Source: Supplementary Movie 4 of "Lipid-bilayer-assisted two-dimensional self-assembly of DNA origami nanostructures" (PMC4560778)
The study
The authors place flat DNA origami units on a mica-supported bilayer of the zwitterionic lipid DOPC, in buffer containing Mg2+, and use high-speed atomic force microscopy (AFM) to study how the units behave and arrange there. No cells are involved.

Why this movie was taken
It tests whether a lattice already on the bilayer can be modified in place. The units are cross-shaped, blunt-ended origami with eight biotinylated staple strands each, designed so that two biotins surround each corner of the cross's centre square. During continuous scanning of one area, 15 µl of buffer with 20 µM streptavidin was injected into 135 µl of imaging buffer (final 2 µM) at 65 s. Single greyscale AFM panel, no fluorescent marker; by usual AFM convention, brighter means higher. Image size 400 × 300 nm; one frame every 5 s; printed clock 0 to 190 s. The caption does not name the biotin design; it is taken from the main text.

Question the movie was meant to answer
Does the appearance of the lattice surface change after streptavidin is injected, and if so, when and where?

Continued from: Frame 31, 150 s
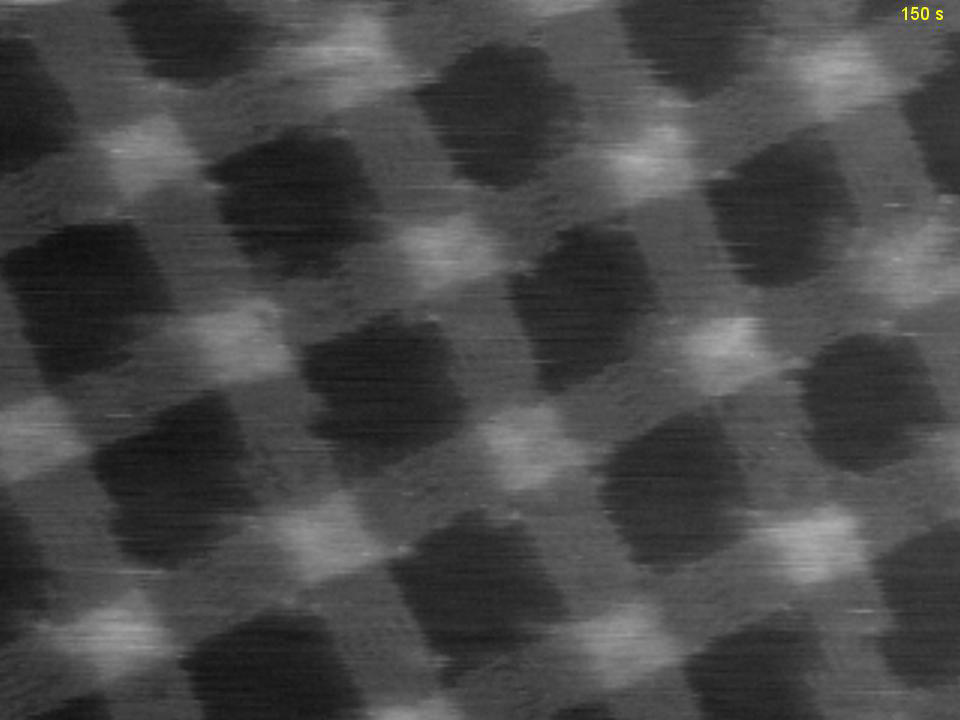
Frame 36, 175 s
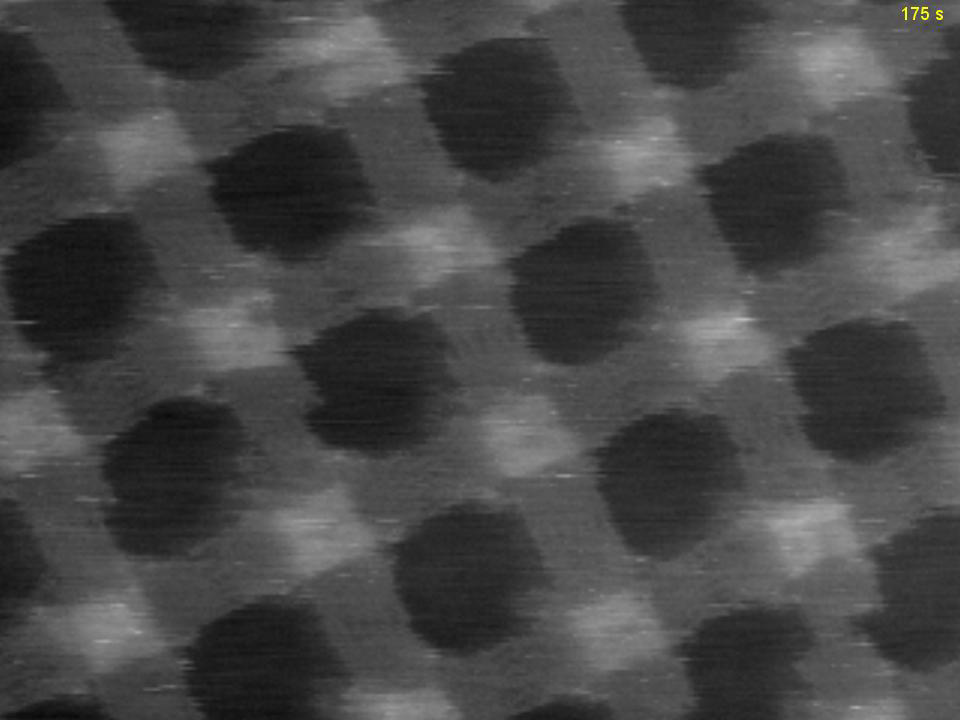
Streptavidin has probably filled most of the lattice's accessible corner sites. The main step came soon after 150 s: several openings on the left still had square corners then, most had rounded by about 160 s, and there is little further change up to 175 s. Corners now reach about 6 nm less far from the opening's middle than before binding, close to one tetramer's width, and the added material stands at about arm height. Mid-side widths and centre heights have not changed, as expected if protein held by the paired biotins projects over the bilayer beside each centre square.

Many specks keep their positions at the corners from scan to scan, some in pairs about 10 nm apart flanking one corner, which fits separate tetramers on the two arms. The helix-scale texture has not faded, so loss of tip sharpness is a poor explanation. One opening's notched edge lies where that arm was already ragged before injection, so it is probably DNA at a cross-to-cross junction.

Short bright dashes on arms and centres are more frequent in some scans, including this one, but they move. They may be loosely adsorbed protein pushed by the tip, or tracking spikes. Every cross keeps its neighbours.

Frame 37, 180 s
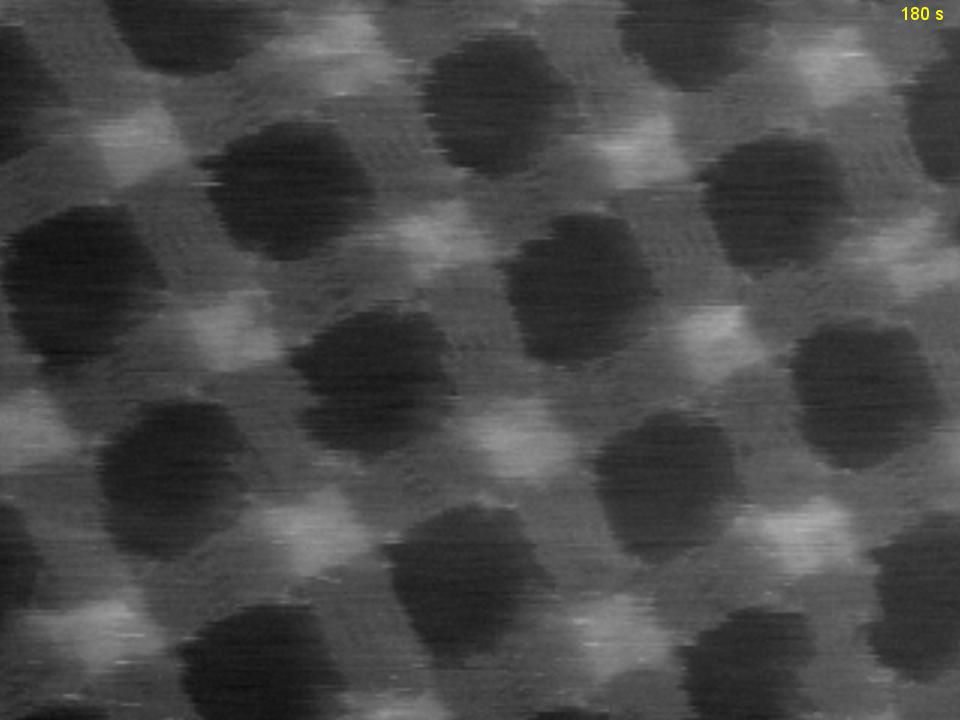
The lattice holds what it has gained, with no clear further uptake of streptavidin over these 5 s. Most openings stay rounded where the arms meet the centre squares, and small specks still dot their corners at the same lattice positions, as expected if biotin-bound protein projects over the bilayer there. Helix-scale texture on the arms is as fine as it was before the corners filled, so the tip still resolves detail while the rounding remains. That weakens the blunt-tip explanation, although a few openings keep pointed corners, so occupancy is probably still uneven.

The notched opening keeps its indentation at the same edge. The arm was ragged at that place before streptavidin was added, about where two crosses meet end to end, so offset or frayed helix ends are the likelier cause; the rounding of the corners on either side makes the notch stand out more. By contrast, many short dashes on the arms and centres have gone or moved, supporting transient contacts rather than stable binding. Every cross keeps its neighbours, and the sheet shifts by only a few nanometres.

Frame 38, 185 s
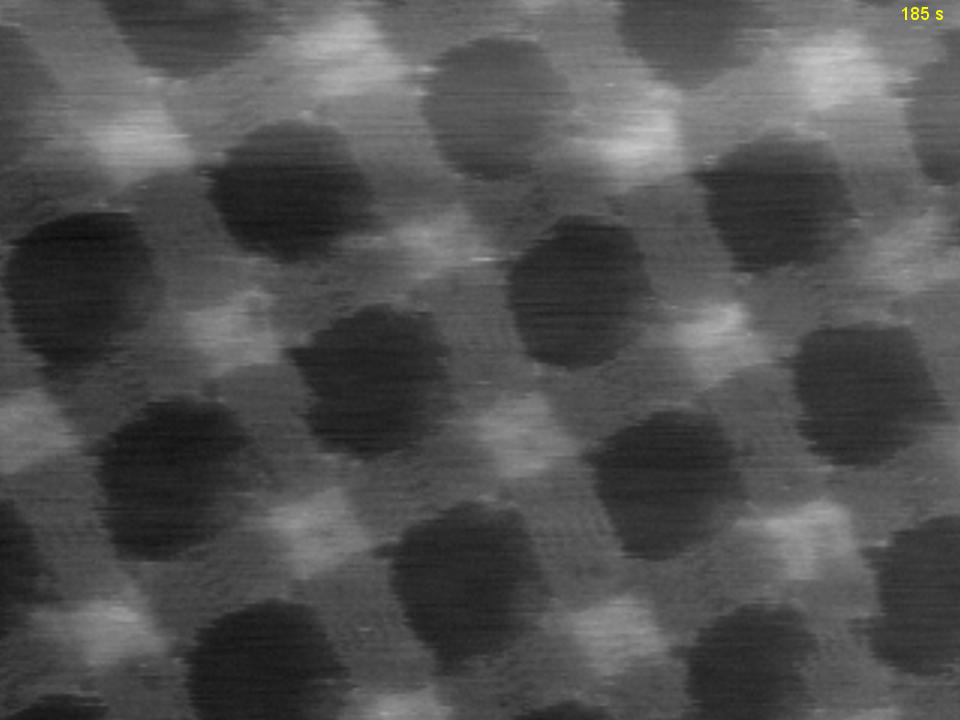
The lattice keeps its probable streptavidin load 120 s after injection, with no clear new uptake over these 5 s. One small speck stays at the same inner corner, where two arms meet beside a right-hand centre square. Specks around the corners of the opening next to it also sit where earlier scans had them, first seen between about 140 and 155 s. They brighten and dim but return to the same lattice positions, as expected for protein held tightly by biotin on a flexible tether and nudged by the tip.

One central opening loses the step in its upper edge and becomes rounder, and the notch beside the ragged arm edge is now shallower. That edge was uneven before streptavidin arrived, so its small changes probably reflect frayed helix ends that the tip can move.

The brighter upper band raises bilayer and DNA together, so it is a height offset, not added protein. Every cross keeps its neighbours.

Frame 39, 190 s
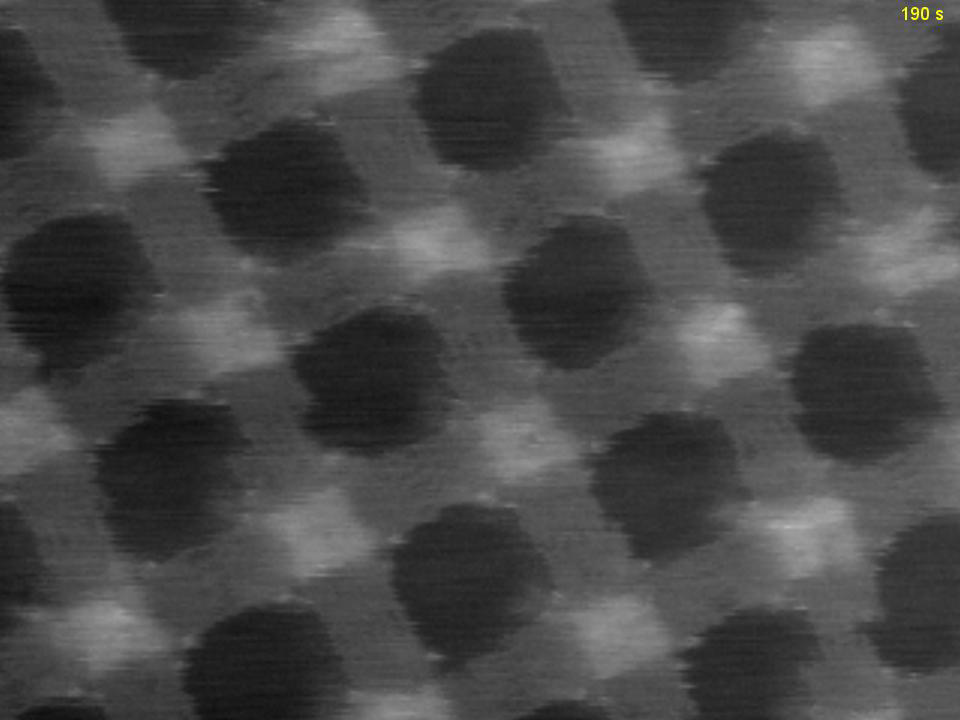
The lattice ends the movie intact and probably well loaded with streptavidin at its corner sites, 125 s after injection, with no clear further uptake in these last 5 s. The speck at the inner corner beside the right-hand centre square is still there. Two small raised spots, about 10 nm apart, lie beside the upper edge of the neighbouring opening, close to its corner. Spots have occupied both places in nearly every scan since 150 s, so they are probably two bound tetramers rather than a passing contact.

The upper region has returned to the height of the rest, confirming that its earlier brightness was an offset. Most openings remain rounded and ragged, and the central opening still has a shallow notch at the arm edge that was ragged from the start.

Overall, isolated corner bumps appear at 120-125 s, corners fill widely between about 140 and 160 s, and the change then holds, while every cross keeps its neighbours. The added material stays at the designed biotin sites and the openings do not narrow, so streptavidin binding is strongly supported, though nothing here identifies the protein directly.

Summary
Cross-shaped DNA origami units form a two-dimensional lattice on a fluid DOPC bilayer. Mg2+ probably holds them there weakly, and stacking between blunt helix ends probably joins their arms. From 0 to 60 s the lattice keeps its roughly 90 nm repeat, raised centre squares and nearly square openings over bilayer, so scanning alone does not reshape it. Streptavidin is injected at 65 s. Height offsets hide much of the field until 75 s, and loose material trapped in one opening disappears by the 65 s scan. The sheet then reappears intact but displaced abruptly by about 46 nm. At 120-125 s bumps appear at the corners of two centre squares. From about 140 s, somewhat earlier on the right, openings round where arms meet centre squares and specks settle there. Half of the changing corners have filled by 145-150 s and most by 160 s; the change then holds to 190 s. This is probably streptavidin captured by the paired biotins and projecting over the bilayer. No cross visibly leaves its neighbours.

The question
Yes. The surface changes after injection, first at isolated sites 55-60 s later, widely at about 75-95 s, and then it levels off. The change lies at the inner corners between arms, matching the designed biotin sites: corners reach about 6 nm less far into the opening, while mid-side widths and centre heights stay constant. New specks that keep their lattice position lie almost entirely within about 12 nm of these corners, mostly starting at 135-160 s. Unchanged widths and undiminished helix texture make a blunted tip an unlikely cause. In the paper's companion streptavidin movie, lasting particles instead appear on the arms and the openings stay square, so injection and scanning alone do not round them. Bound streptavidin is therefore strongly supported, but the protein is not identified directly, exact occupancy is uncertain, and there is no biotin-free lattice.

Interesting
1. Whole corners fill to about arm height, and some carry a pair of specks about 10 nm apart. Tetramers on the two arms may simply sit side by side, or one may bridge both arms and draw DNA into the corner. Confidence: high for the pattern, low for bridging. Test with one biotin per corner, monovalent streptavidin, and biotin-blocked streptavidin.

2. Half of the filling corners have filled about 80-85 s after injection. In the companion movie, with particles on the arms, the first come about 65-95 s after injection and half are in place by about 130 s. Both lags are far longer than the seconds expected from reported association rates (PMC6394990), so slow mixing is more likely than biotins hidden at the corners alone. Confidence: high for the lag, moderate for its cause. Test by injecting dye to time mixing and by varying streptavidin concentration.

3. Injection removes loose material from an opening but no lattice cross, and the sheet shifts as a unit. Stacked contacts may hold what weak adsorption alone cannot. The shift may be sliding over fluid DOPC or a stage step. Confidence: high for both events, low for their causes. Test with buffer-only injection, a mica-fixed marker, and fluid and gel-phase bilayers.

